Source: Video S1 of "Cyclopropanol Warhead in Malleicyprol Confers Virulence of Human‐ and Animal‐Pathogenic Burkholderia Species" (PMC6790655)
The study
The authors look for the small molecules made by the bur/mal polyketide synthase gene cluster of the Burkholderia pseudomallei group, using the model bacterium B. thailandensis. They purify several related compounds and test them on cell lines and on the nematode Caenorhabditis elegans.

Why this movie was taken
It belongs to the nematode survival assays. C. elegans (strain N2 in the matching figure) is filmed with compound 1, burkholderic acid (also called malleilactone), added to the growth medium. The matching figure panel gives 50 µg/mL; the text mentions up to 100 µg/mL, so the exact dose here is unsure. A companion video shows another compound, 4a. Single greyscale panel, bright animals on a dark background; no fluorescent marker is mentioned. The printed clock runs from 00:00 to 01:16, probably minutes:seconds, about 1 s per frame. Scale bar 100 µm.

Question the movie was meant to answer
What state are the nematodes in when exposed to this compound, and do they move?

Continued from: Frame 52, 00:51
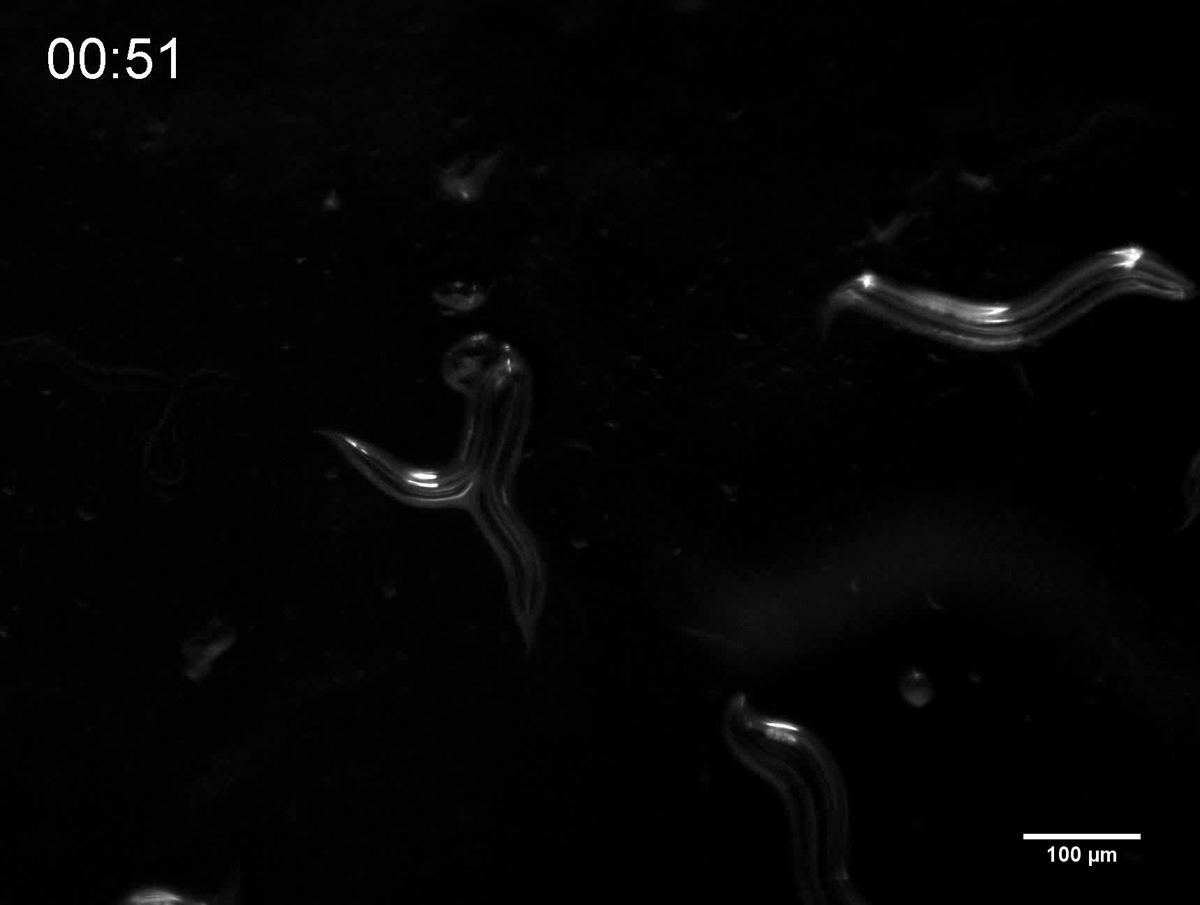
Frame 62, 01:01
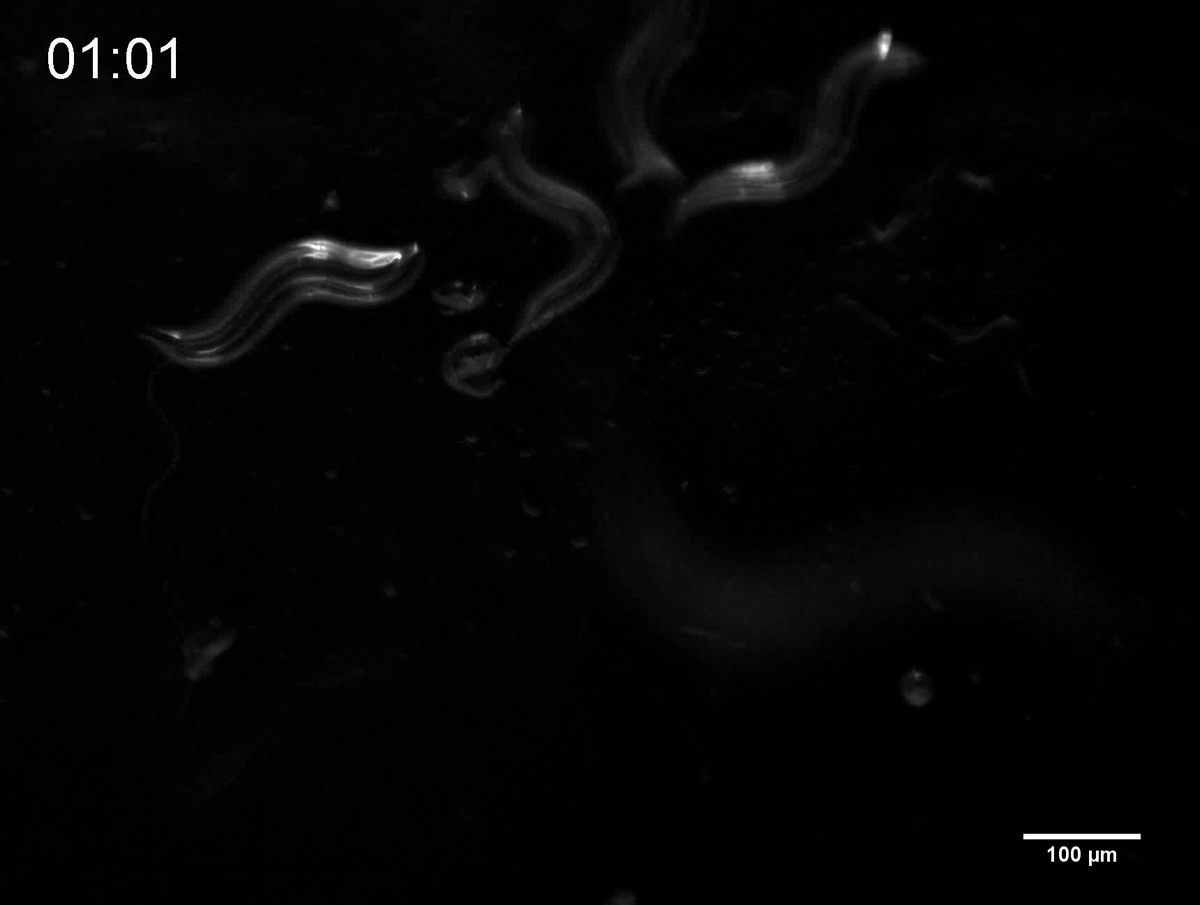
These nematodes keep travelling, and contact now seems to organise their movement without trapping them. The worm from the lower edge is revealed as two larvae crawling together: their tips advance 65–75 µm/s, then they fork by 00:59. A second pair beside the egg-sized body moves more slowly, about 30 µm/s, and also splits. Neighbours from the two pairs probably leave together at the top, since that body ends in two tails.

At left, two worms meet at 00:59 and by 01:01 lie flank to flank with matching bends, advancing about 105 µm/s. The shared film and body contact could align their waves; no signalling between them is needed.

The right-hand worm leaves at roughly 35 µm/s, slower than before, and a lasting wavy trace marks its path, probably a groove pressed into the substrate. Such grooves resist sideways slip. The blurred thick body keeps pushing its front ahead at roughly 20 µm/s while its trough stays put, so it crawls slowly with fixed bends. There is still no visible paralysis under burkholderic acid.

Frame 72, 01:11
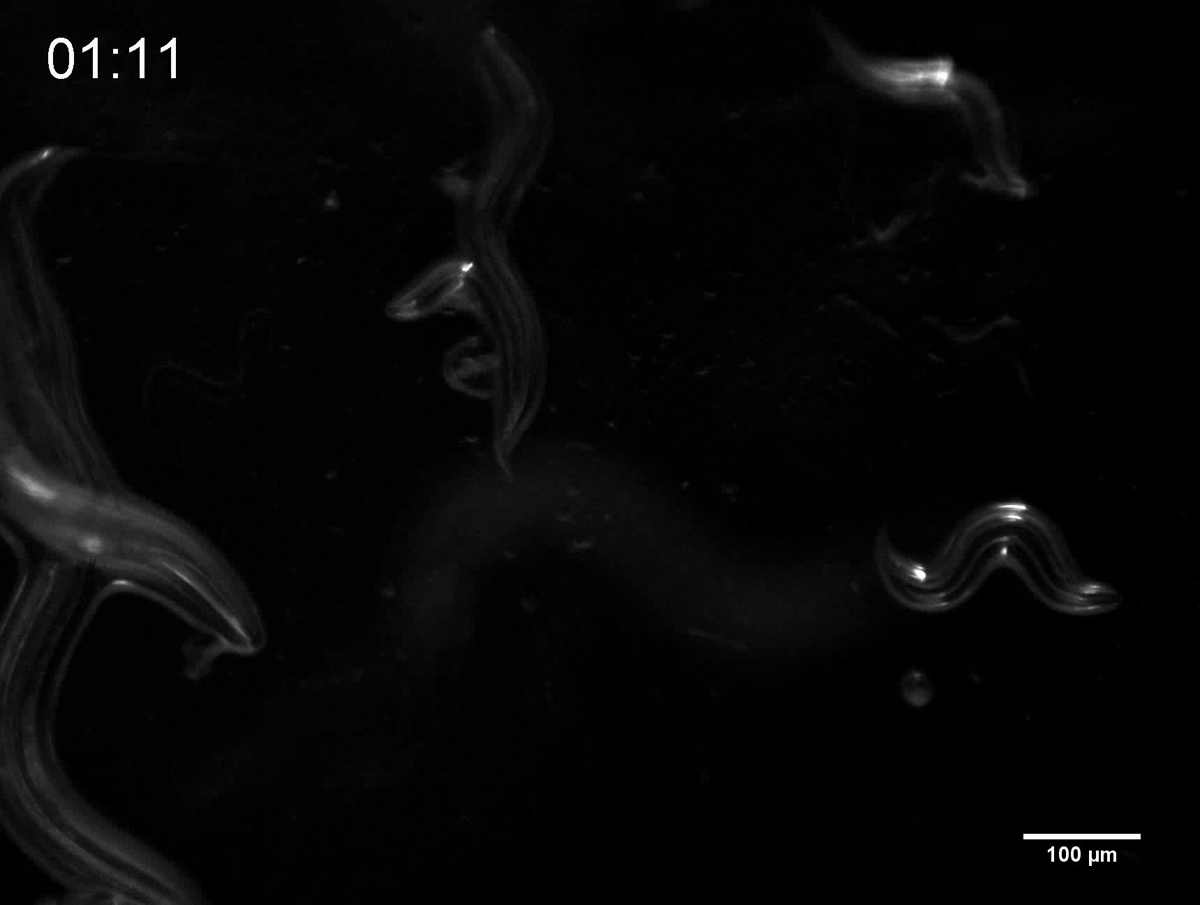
These nematodes still crawl across the whole size range, more than a minute into the movie. A mid-sized larva enters from below and covers about 580 µm in 8 s (roughly 75 µm/s) with its tapered tail trailing, so sustained forward drive remains. A spot beside its trunk at 01:06, then a blunt end peeling off its flank by 01:11, probably reveal a smaller companion.

The aligned left-hand bodies meet the central worm at 01:03 and slide past it in the opposite direction. One body, or possibly the pair still together, leaves at about 100 µm/s and curls into deep, regular bends, so close contact again delays it only briefly.

A thick animal sweeps down the left at about 145 µm/s, and another thick end crosses it by 01:11. The blurred body's rear now withdraws as well, near 20 µm/s, while its trough stays fixed and its front turns down toward the lower left. The whole animal is therefore threading slowly through its own track. Burkholderic acid still causes no visible paralysis.

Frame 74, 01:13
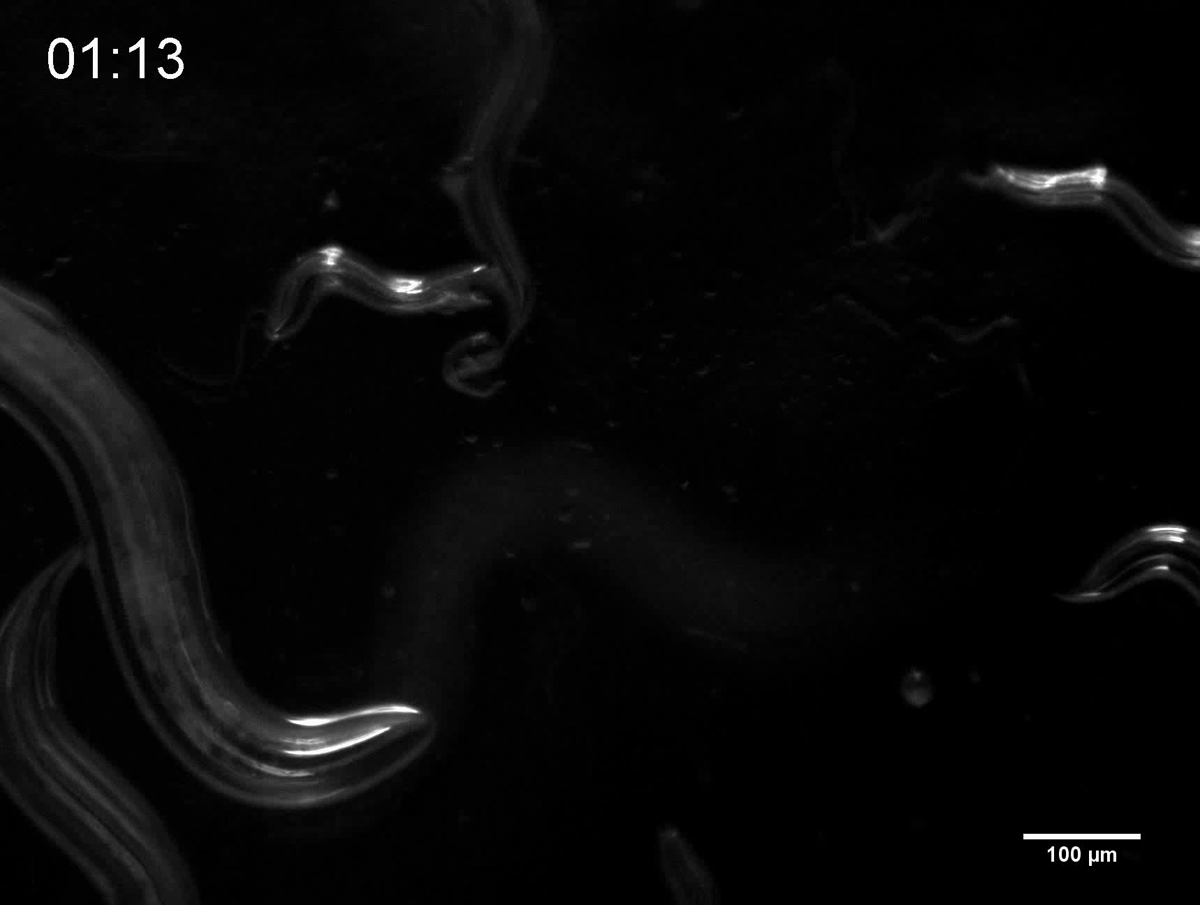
The adult now pushing in from the left searches with its head as it crawls. Its tip swings about 145 µm to one side by 01:12 and 195 µm back by 01:13, and the new bends follow along the trunk. A clear front of roughly 150–180 µm gives way to granular tissue, probably the junction of pharynx and intestine, which supports calling this end the head. The first thick animal slides out from beneath it at about 170 µm/s, its pointed tail trailing and still briefly joined by film.

The smaller companion is confirmed as a separate larva: it crawls off the mid-sized animal's flank at about 80 µm/s, with only its rear still touching. At right, the deeply bent larva leaves with its crests almost fixed, so its wave passes backward with little slip. Another exits above at about 100 µm/s. Near the end of the movie, no paralysis is visible under burkholderic acid.

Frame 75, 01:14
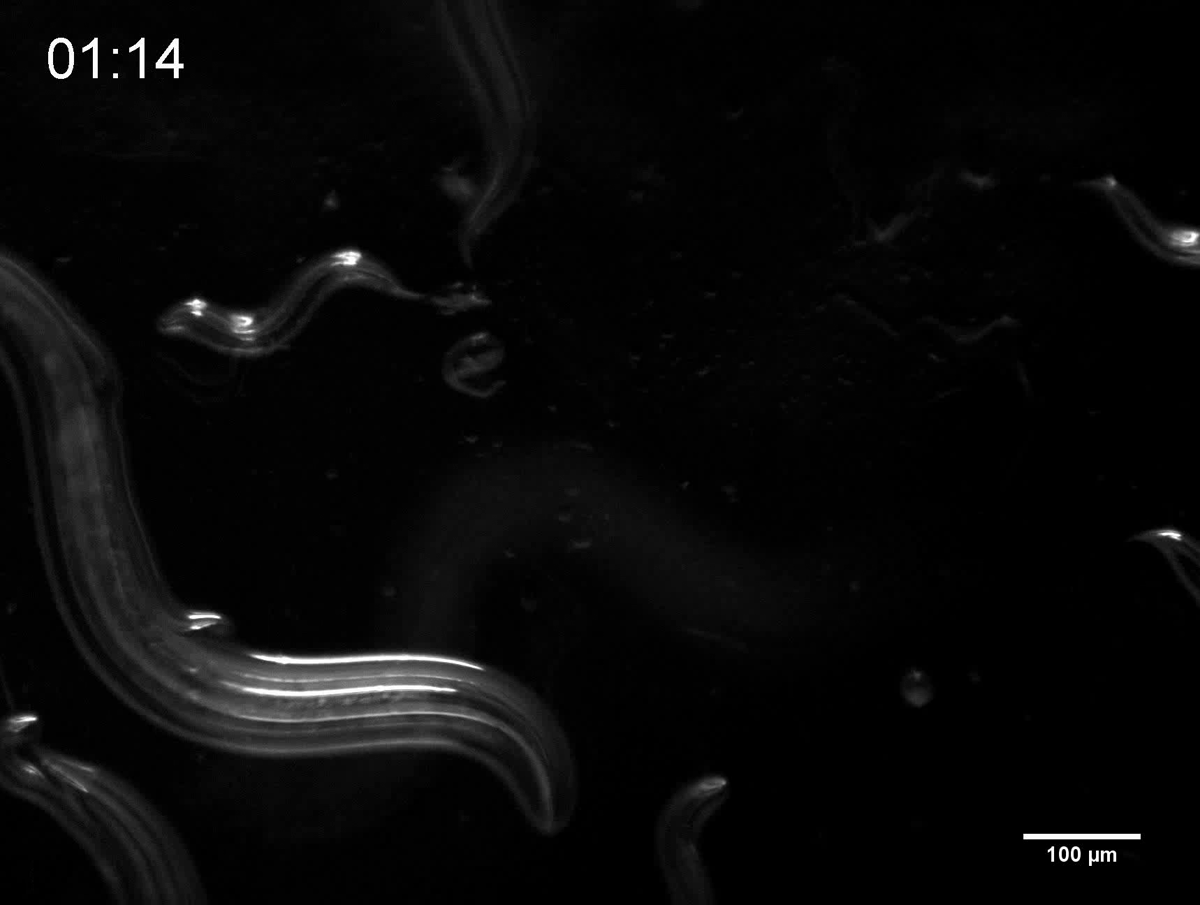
The adult's head sweep has reversed again, so its anterior oscillator and muscles keep alternating sides about once a second. The tip travels about 140 µm and now bends opposite to its 01:13 posture, while the previous trough passes back along the trunk. That trough also shifts sideways and rearward, so this large body slips more than the larvae do. A small blunt end now stands out in the adult's inner bend, probably an L1-sized larva held along its flank by the shared film.

The smaller companion is now free and whole, about 260 µm long, crawling at roughly 95 µm/s. The mid-sized animal's pointed tail withdraws past a curl-shaped mark that has lain there since the start, so the mark is a fixed surface feature, not part of the tail. At right, two departing larvae draw their tails about 80 µm through nearly fixed crests. A newcomer at the lower edge advances about 60 µm and bends. No paralysis is visible under burkholderic acid.

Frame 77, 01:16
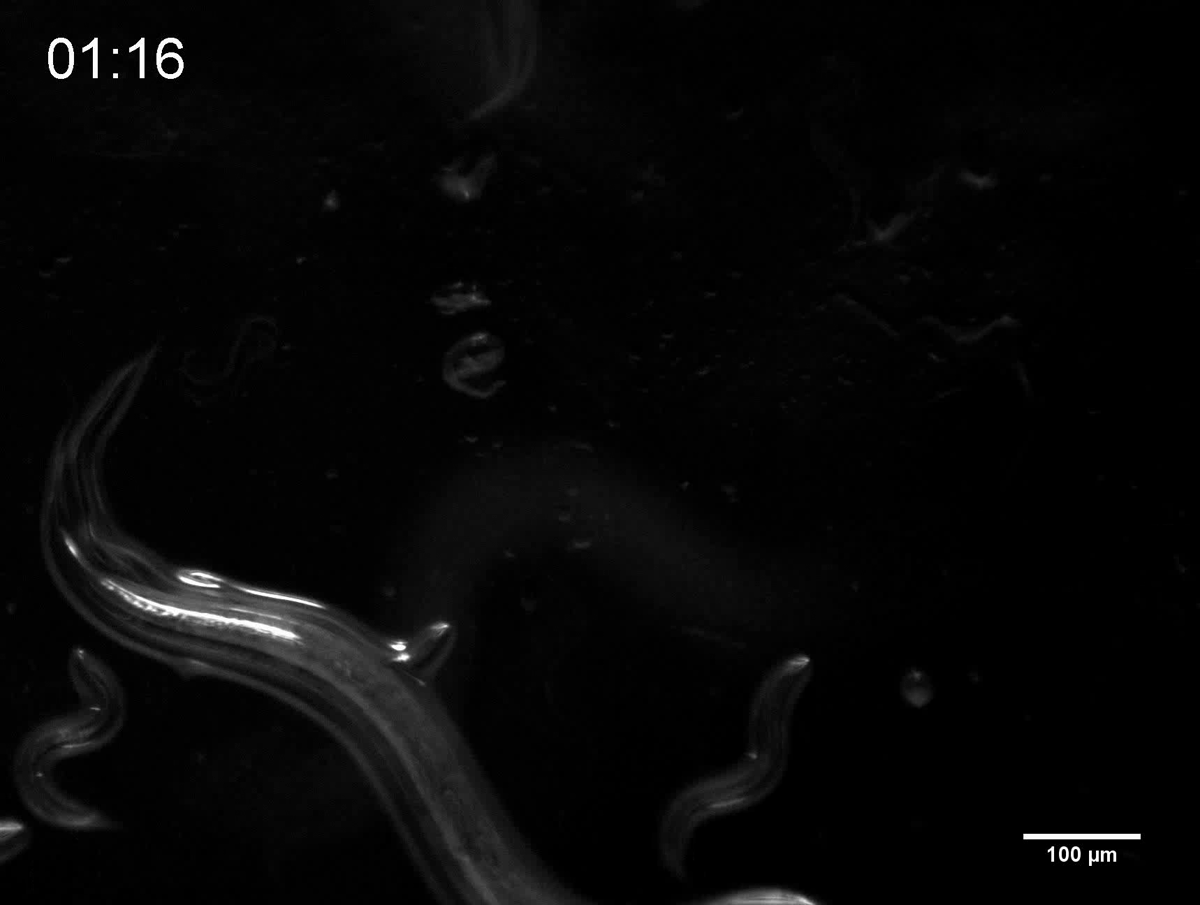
These nematodes end the movie still crawling, and contact with the adult still slows the larvae little. The freed companion meets the adult's rear at 01:15 and merges with its outline. By 01:16 a pointed tip and a bright loop lie about 260 µm apart along the adult's flank, matching that larva's length, so it is probably sliding headward on the shared film. Farther forward, a small blunt end peels out, probably the held larva, now about 190 µm along.

As the thick animal at the lower left departs, an S-bent larva is left free. The lower-edge newcomer, L1-sized at roughly 220 µm, advances 60–75 µm/s with its tail trailing. The mid-sized animal's tail withdraws from the fixed mark beside it. The blurred body's rear shifts by only about 25 µm in 2 s and is still in the last second, while a faint blur beneath the adult is probably its front, so it is slowing or pausing rather than shown to be paralysed.

Over 76 s, these animals are alive, mobile and unparalysed under burkholderic acid; without dose, exposure time or a control, slower toxicity remains untested.

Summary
*C. elegans* crawls by contracting dorsal and ventral body-wall muscle alternately against a pressurised body and elastic cuticle. The bend normally starts near the head, and known stretch feedback helps carry it backward [PMC8560089]. Under burkholderic acid this system kept working. By 00:03 a larva was sliding through nearly fixed body crests, a sign of low slip. An adult-sized animal reversed at 00:07–00:13, another probably did at 00:29–00:30, and a slender worm probably made an omega turn at 00:16–00:26, its tail unfolding last. Another adult, about 0.95 mm long, crawled at roughly 140 µm/s from 00:16 and swung its head from side to side. Larvae typically moved at 50–100 µm/s, and both an L1-sized animal and a larger one undulated at about 0.5 per second, as far as images 1 s apart can tell. Touching bodies clustered, probably through a shared water film, yet most slid apart; the main cluster dispersed between 00:28 and 00:41. Apparent stalls were followed by renewed movement. From 01:11 to 01:16 another adult swept its head while small larvae slid along or left its flank.

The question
The nematodes are alive, mobile and outwardly intact. The movie answers clearly whether they move: coordinated crawling appears at 00:00–00:03, fast adult crawling at 00:16–00:26, and larvae and adults still travel at 01:11–01:16. Reversal at 00:07–00:13 and the probable omega turn show varied behaviour as well as forward drive. No visible animal remained paralysed; even the blurred one crawled slowly for more than 30 s. The companion movie, reported to show compound 4a, makes the contrast: its large animal holds one posture for 77 s, so real immobility would have been obvious here.

The movie only partly answers whether the compound is harmless. Exposure time and exact dose are unknown, there is no untreated control, and animals enter and leave. Mild slowing, delayed death, or effects on feeding or fertility could be missed.

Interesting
First, larvae about 220–280 µm long, near hatching size, crawl beside adults (00:25, 01:16), and an oval body about 43 by 20 µm is exposed after an adult passes (00:26). Egg laying, hatching and early life may be possible under the compound, but larvae could have been added or be starvation-arrested, and the oval may be moved debris. Larval size is fairly certain, origin is not. Place synchronised adults or eggs on compound and vehicle, then count laying, hatching and development.

Second, touching worms align their bends (00:16, 00:59–01:01), and strands thin between separating bodies (00:12, 00:38). A water film probably couples them mechanically. I am moderately confident; touch sensing may contribute. Vary film thickness and compare wild type with touch-defective *mec-4* mutants.

Third, a thick, out-of-focus animal threads slowly through its own track at about 20 µm/s from about 00:39 to 01:12, then nearly stops by 01:16. The fixed bends suggest it is burrowed in the agar, where resistance is higher, but it could be impaired; my confidence in the cause is low. Focus through the agar, track individuals for hours, and compare burrowing, speed and touch responses with vehicle controls.

